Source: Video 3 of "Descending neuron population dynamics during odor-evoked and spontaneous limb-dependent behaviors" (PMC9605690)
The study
The authors image the axons of many descending neurons (DNs, which run from brain to ventral nerve cord) in tethered adult female Drosophila behaving on a spherical treadmill, and ask how their activity relates to behaviour and odours.

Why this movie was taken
It is one of a set of behaviour-triggered averages, here for resting. A brain-restricted driver (otd-nls:FLPo; R57C10-GAL4, tub>GAL80>) expresses the calcium indicator GCaMP6s and tdTomato. Top left: one example resting epoch, with a clock relative to onset (-1.0 to 4.0 s). The other five panels (Fly 1 to 5) are coronal (x-z) two-photon sections of the thoracic cervical connective, acquired at about 16 Hz, field about 82 µm wide. Colour is %ΔF/F (blue low, red high), averaged over epochs, with the first five frames of each epoch as baseline; each fly has its own scale. A red circle marks onset; it turns cyan when too few epochs remain, and the last valid image is then held.

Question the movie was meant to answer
Does DN axon activity change around the onset of resting, where in the connective, and how do locations compare between flies?

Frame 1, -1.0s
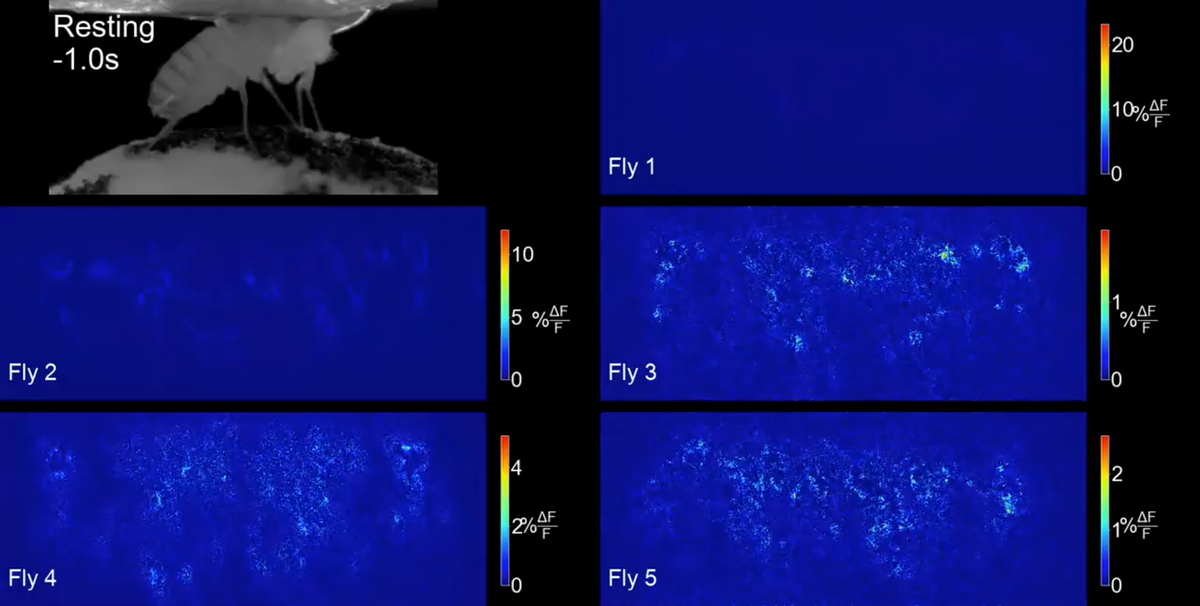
Descending neurons carry the brain's commands and state signals down the neck to thoracic circuits that move the legs, wings and other body parts. Here their axons are cut across as they run through the connective, so each small patch is one axon or a tight group, and the brain-restricted driver largely excludes ascending axons. Spiking lets calcium into these axons and GCaMP6s brightens. It does so with a slow decay, so activity from an earlier movement can outlast that movement. The experiment asks which axons rise or fall as a fly becomes still. Because the scale stops at zero, falls below baseline would be hard to see.

One second before rest onset, the example fly stands with its legs on the ball; a single image cannot say whether it is moving. The axons sit near their reference level, as they must, since this frame belongs to the baseline. Flies 1 and 2 are almost uniform, on scales reaching above 20% and 10%. Flies 3 to 5 show speckle clustered over the axon-rich parts of the connective, but their scales span only about 2 to 5%, so this is probably mostly measurement noise and small fluctuations, not a coordinated DN response.

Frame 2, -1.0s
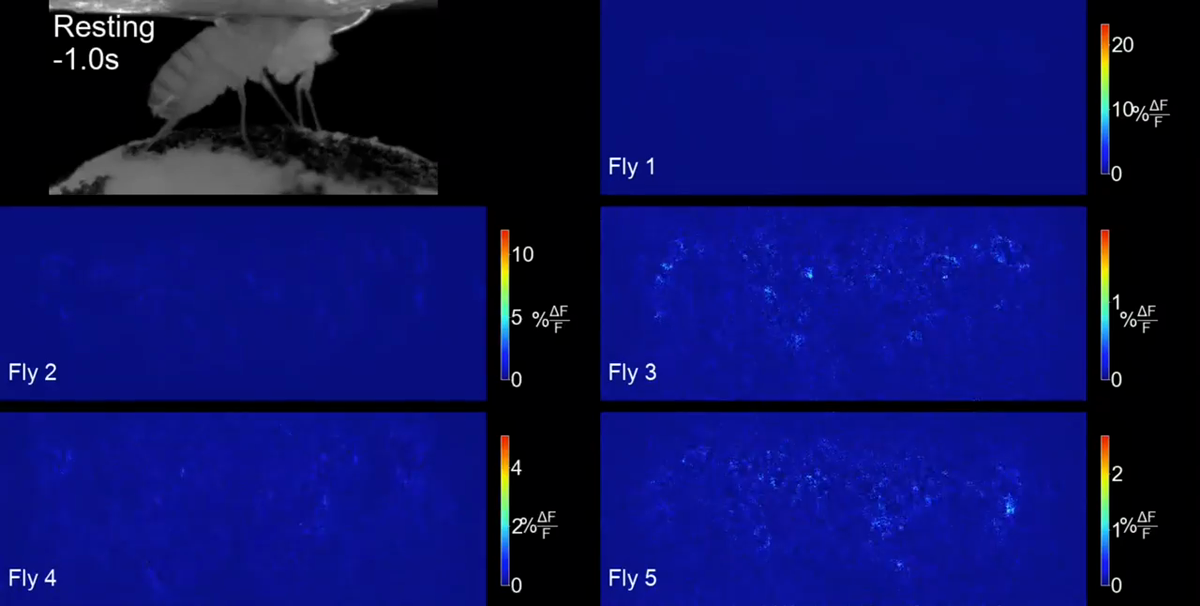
The descending axons stay near baseline, with no coordinated rise in any fly. The example fly's legs hold the same stance, though less than a tenth of a second has passed, too little to show that it is already still.

In Fly 4 most of the fine signal over the axon bundles has gone. It has thinned in Flies 3 and 5, leaving a few small spots, and the faint axon-sized patches in Fly 2 have faded. GCaMP6s normally takes hundreds of milliseconds or more to decay, so such brief, grainy signal fits measurement noise better than separate bursts of spiking.

A small real decline is also possible. If axons were still losing calcium from earlier movement, the first image would sit slightly above the five-frame average and then sink toward it, and further falls below zero would be hidden. Fly 2's smoother patches fit this somewhat better than the speckle does, but two baseline images cannot settle it.

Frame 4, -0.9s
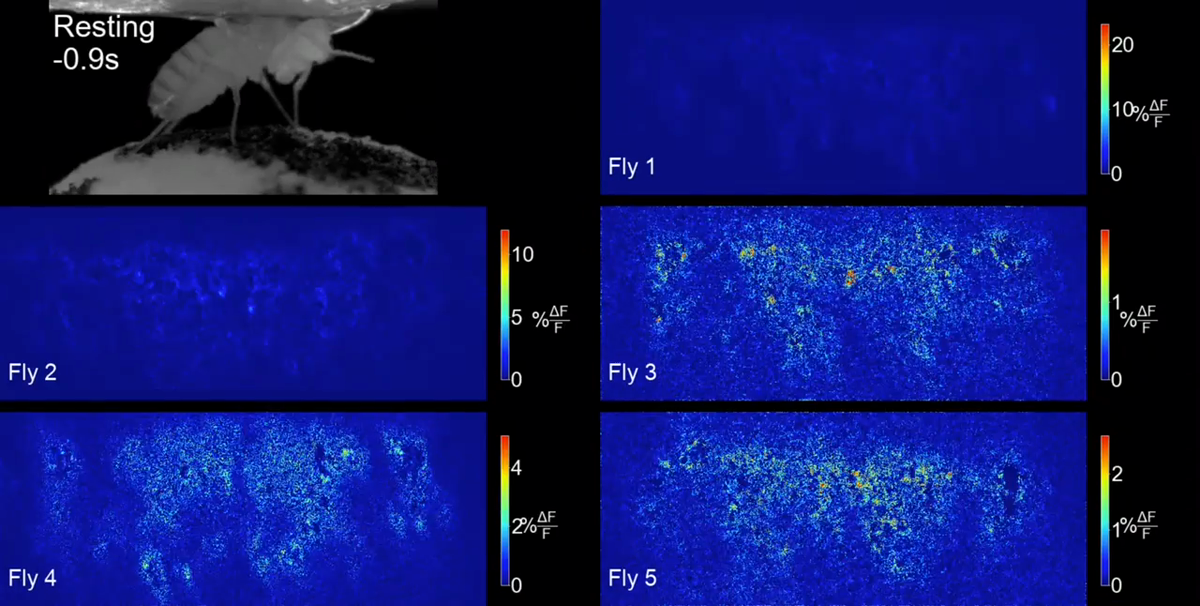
The example fly is still moving: it has lifted one foreleg off the ball and now holds it stretched out ahead of its head, while the other visible legs keep their stance. This is one epoch, so it cannot be matched directly to the averaged axon maps.

In Flies 3 to 5, signal rises across most of the axon-bearing tissue within about a tenth of a second, but it is grainy and only about 1 to 3%. GCaMP6s brightens too slowly for a near-simultaneous onset in several flies to suggest a burst of DN firing; small brightness fluctuations or image processing are more likely, and this still falls within the baseline window.

Finer differences may be biological. Fly 2 shows faint, smooth, axon-sized patches, suggesting weak activity or slight tissue movement. In Fly 5, a lateral bundle near the earlier bright spot is now a dark gap, consistent with calcium falling there while neighbours rise.

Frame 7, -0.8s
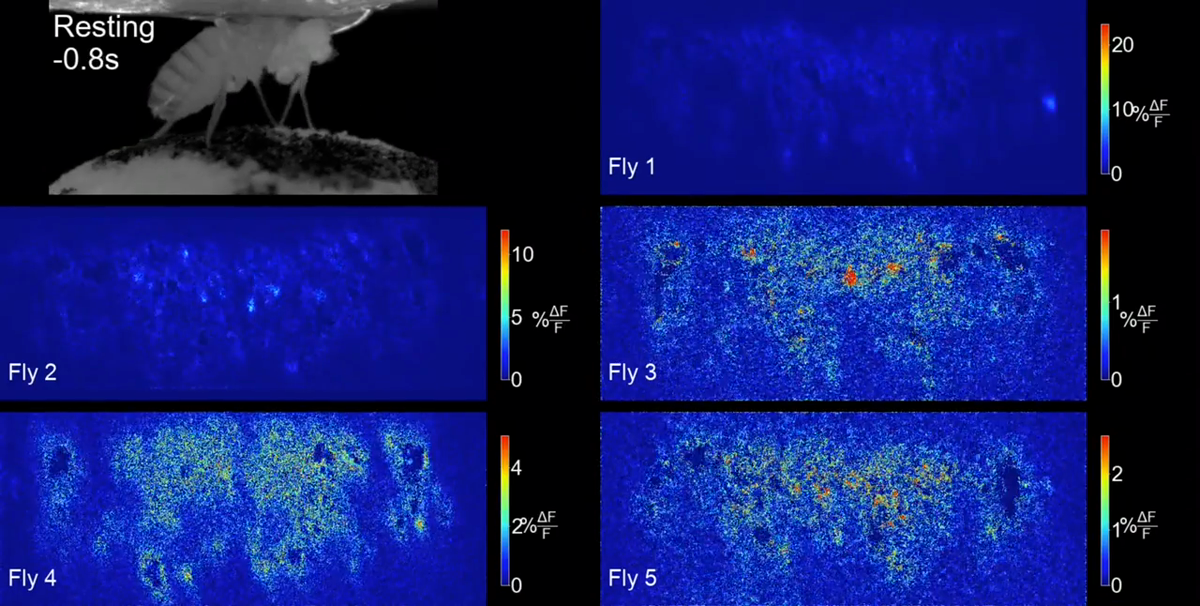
The example fly is still stepping, not resting: it has swung the raised foreleg down onto the ball, while a middle leg now reaches further back beneath the body. The DN axons it carries are therefore probably still working in a moving animal.

In the averages, small groups of axons now show local signal that builds in place. In Fly 1, a patch at the lateral edge brightens steadily to about 4% and two faint ventral spots emerge; in Fly 3, a dorsal spot near the midline strengthens to about 1%. That steadiness fits real GCaMP6s signal. For Fly 1's lateral axon it is probably not ongoing walking drive, because this axon stays silent in the companion average around walking onset in the same fly. Fly 2's persistent patches also favour activity, though tissue shift remains possible.

The diffuse rise in Flies 3 to 5 levels off below about 1% on average. A similar step at the same moment in the head-grooming averages points to image processing. Lateral bundles on both sides in Fly 4, and most clearly one side in Fly 5, stay dark; they are among the profiles that brighten most around walking, so they may be losing calcium. Rest onset is still 0.8 s away.

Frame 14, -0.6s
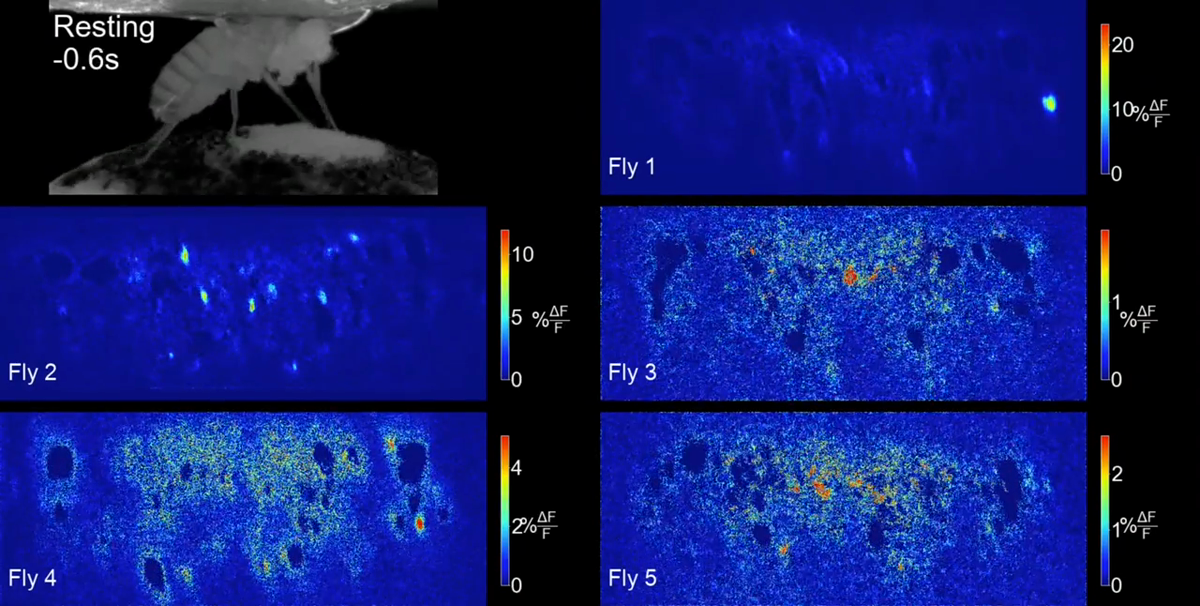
The DN population is splitting before rest: a few axons gain calcium while others lose it. In Fly 2, separate axons brighten smoothly in place to about 4–7%, and Fly 1's lateral-edge axon passes 10%. One lateral axon in Fly 4 reaches the top of its 5% scale. This steady growth at fixed sites fits sustained firing and weakens my tissue-shift alternative for Fly 2.

In Flies 3 to 5, dark axon-sized gaps widen and multiply, several paired across the midline. They coincide with axons that brighten most in the same flies around walking: roughly 70–90% of that area now reads zero, against about a quarter to a third elsewhere. A ventral left-right pair that dominates the head-grooming averages darkens too in all three flies. Walking- and grooming-related DNs are therefore probably becoming less active on average, although the clipped scale hides by how much. Elsewhere, halting neurons inhibit walking-promoting DNs (PMC11446846), which could produce such a fall.

The example fly is still walking, swinging its forelegs and turning the ball fast. The rising axons could promote stopping or reflect earlier behaviour; the one-sided signals in Flies 1 and 4 might come from a few unusual epochs.

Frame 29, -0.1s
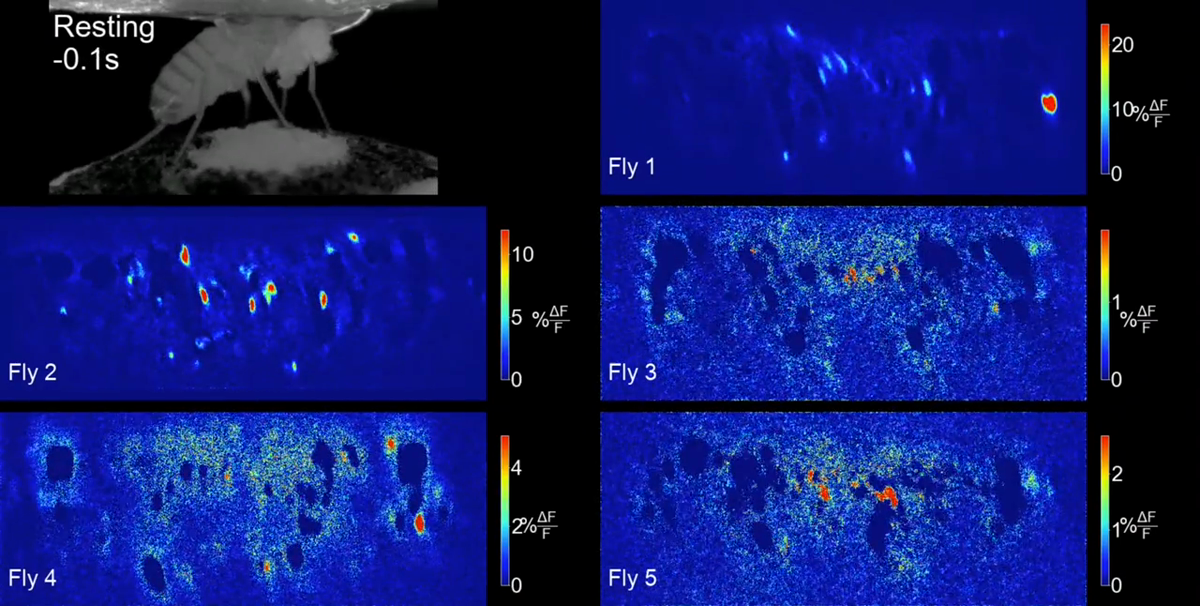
The opposing trends deepen as rest approaches, mostly in axons already changing. Fly 1's lateral axon exceeds 20%, and a weaker near-midline group joins it at 7–8%. In Fly 2, the same discrete axons climb past 10%; some reach the top of the scale by about -0.35 s, so a plateau there cannot be judged, while others keep rising almost to onset. GCaMP6s integrates spikes, so this firing began before rest onset.

In Flies 3 and 5, dark gaps widen and partly merge over the walking-active axons, so more of these cells are probably losing drive. Diffuse signal thins there too. Near-midline axons diverge: two clusters strengthen in Fly 5, one of them inside a bundle that is strongly active around walking, while Fly 3's brightest spot weakens and breaks up.

The example fly's fast turning of the ball ends at about -0.5 s, but the ball still rocks slowly back and forth. Its legs keep stepping and a foreleg briefly reaches forward before landing. If other epochs also slow before the marked onset, these changes may accompany slowing rather than command rest.

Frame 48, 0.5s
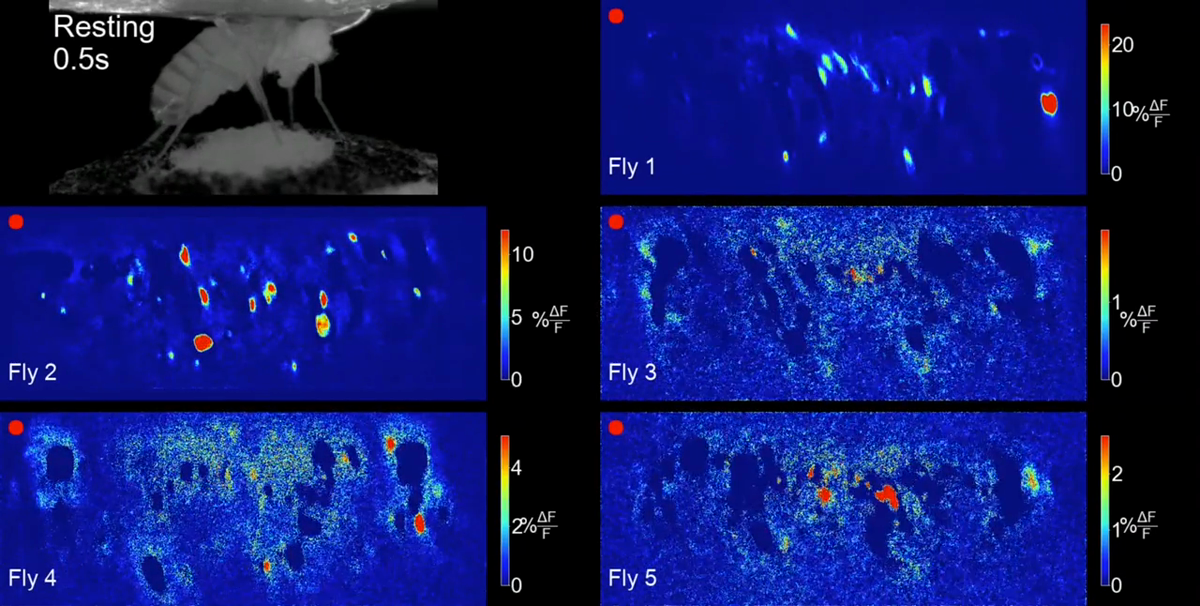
As the marked rest begins, a second wave of descending axons joins in Fly 2, and these are head-grooming axons. A large ventral profile, only faint at -0.1 s, brightens steadily to about 11%; its partner on the other side emerges after 0.2 s and climbs to about 8%, while two small lateral profiles just become visible. All four are the axons that dominate this fly's head-grooming average, and the authors mark the ventral pair as putative DNx01s, whose activity goes with leg contact on the antennae. Grooming or antennal contact in a few epochs therefore probably explains this wave better than settled posture. In Flies 3 to 5 the matching ventral profiles stay dark.

Fly 1's near-midline axons strengthen to about 10%, while its lateral axon stays at the top of the scale; neither group shows much in the walking or grooming averages, so they look more specific to rest. In Flies 3 and 5, lateral patches rise as several dark gaps persist or widen; Fly 4 changes little.

The example fly lifts a foreleg forward twice, lands by 0.2 s and then holds its stance, while the ball rocks on until about 0.35 s. Whether the leg touches an antenna cannot be seen.

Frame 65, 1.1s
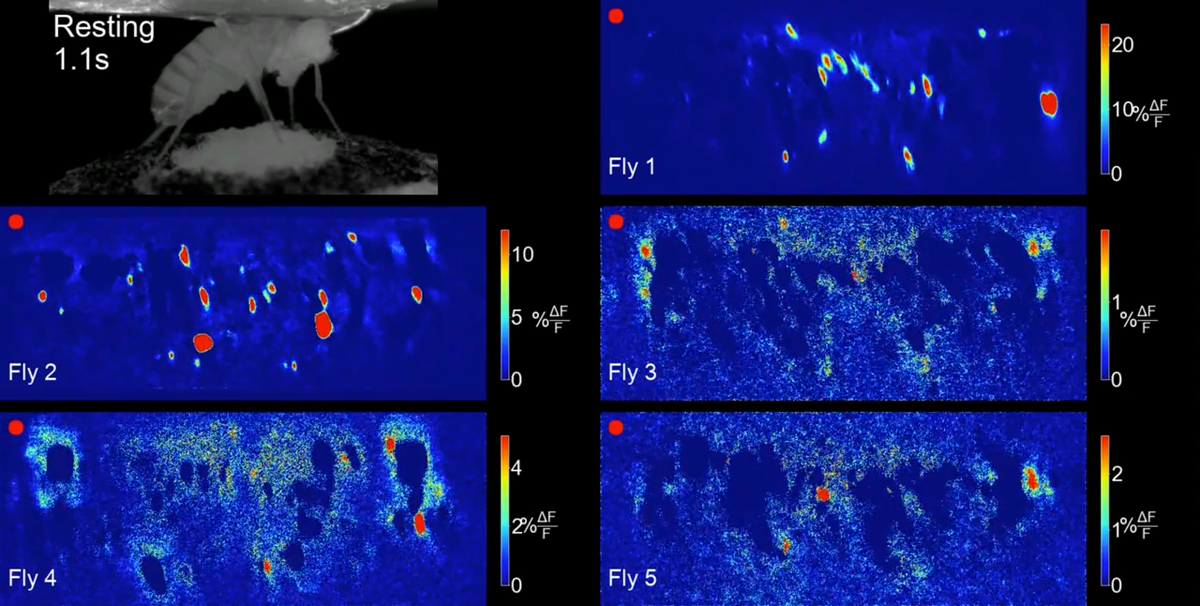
Once the fly is still, descending axons separate into sustained and transient responses. In Fly 2, the two small lateral axons on opposite sides climb above 10% by about 1.0 s and both large ventral axons reach the top of the scale. All four belong to this fly's head-grooming set and rise together, as they do around grooming onset, so they probably form matched left-right pairs driven by grooming or antennal contact in some epochs. Fly 3's lateral patches strengthen on both sides, one lateral patch rises in Fly 5, and in Fly 4 bright rims thicken around the lateral dark profiles on both sides, all more weakly. These rims hug walking-active axons, so a small tissue shift could contribute. Fly 1's near-midline axons keep climbing.

In Fly 5, one near-midline cluster shrinks steadily from about 2.4% at 0.6 s to nothing at 1.1 s while its neighbour stays high. That graded loss fits calcium clearing after firing stops. The cluster lies in a bundle strongly active around walking, so these may be cells that outlast the last steps or mark the transition into rest.

The example fly holds its stance throughout, but the averages cannot show whether every other epoch is as still.

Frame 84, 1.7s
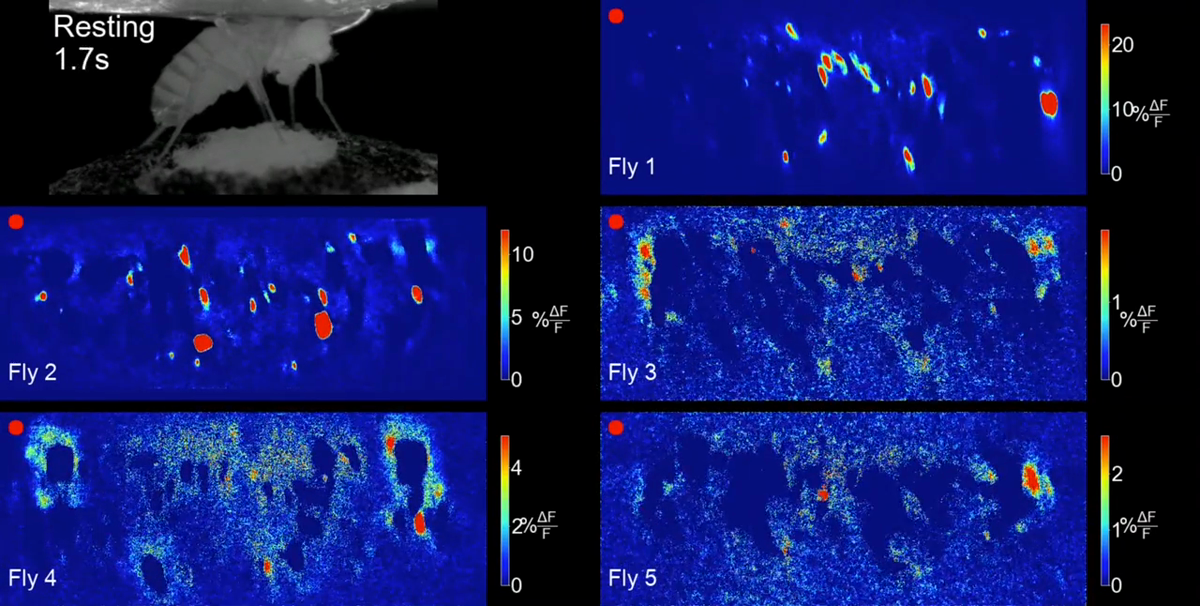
The descending population has moved from recruitment to maintenance, with most active axons holding their signal while the example fly keeps its stance. In Fly 2, the large ventral axons, the putative DNx01 pair, stay at the top of their scale. Leftover walking calcium cannot explain them, since they are silent around walking onset; continued firing in grooming-like epochs could, though clipping hides any slow decline. The small lateral axon on one side does weaken after about 1.4 s while its presumed partner stays high, so the pair is less tightly coupled than it looked.

Fly 1's near-midline and ventral axons still climb slightly, and a dorsolateral spot begins to appear. Lateral patches enlarge gradually in Flies 3 and 5, and Fly 4's lateral rims brighten from about 1.6–1.9% to 2% or more, suggesting a slow rest-related rise, although the edges of darkening axons are also prone to small shifts. Fly 5's remaining near-midline cluster shrinks by about 1.4 s to a small core, so it too is partly transient, and neighbouring dark gaps widen over walking-active axons, consistent with further calcium loss.

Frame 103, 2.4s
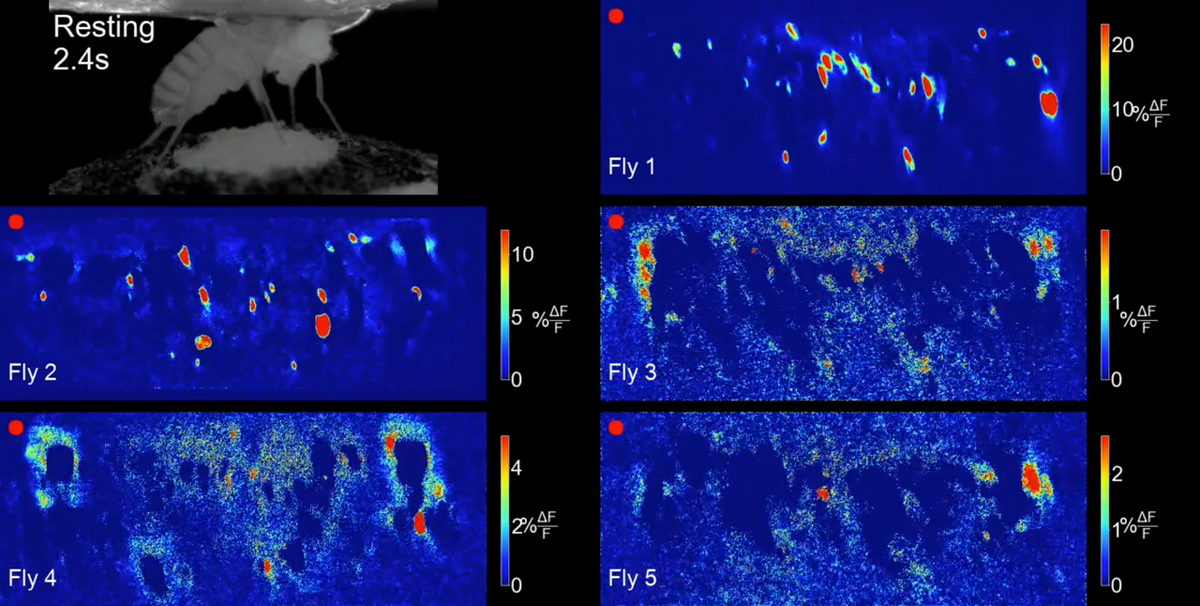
Rest is accompanied by a changing set of descending axons rather than a fixed group. In Fly 1, dorsolateral axons on opposite sides, faint or silent at 1.7 s, climb to about 10–20% while its established axons stay high. They are walking axons: the same sites are bright in this fly's walking average, where they start rising before the fly is scored as walking. They could therefore reflect preparation to move, or small movements in some epochs; the example fly moves no visible leg. One of them rises to about 13% by 2.1 s, steps down between 2.2 and 2.3 s and recovers, which suggests that epochs are already leaving the average.

Fly 2's lateral grooming-set partner now shrinks too, so both members look transient, with staggered declines.

Fly 2's ventral axon on one side stays at the top of its scale until about 2.3 s, then partly drops within 0.1 s, as a far-lateral spot that also belongs to the grooming set ramps up. GCaMP6s clears more slowly than that, so the average has probably lost shorter epochs rather than the neuron suddenly falling silent.

In Fly 5, dark gaps broaden while lateral signal grows modestly; Fly 4's lateral rims also grow. Fly 3 is nearly steady.

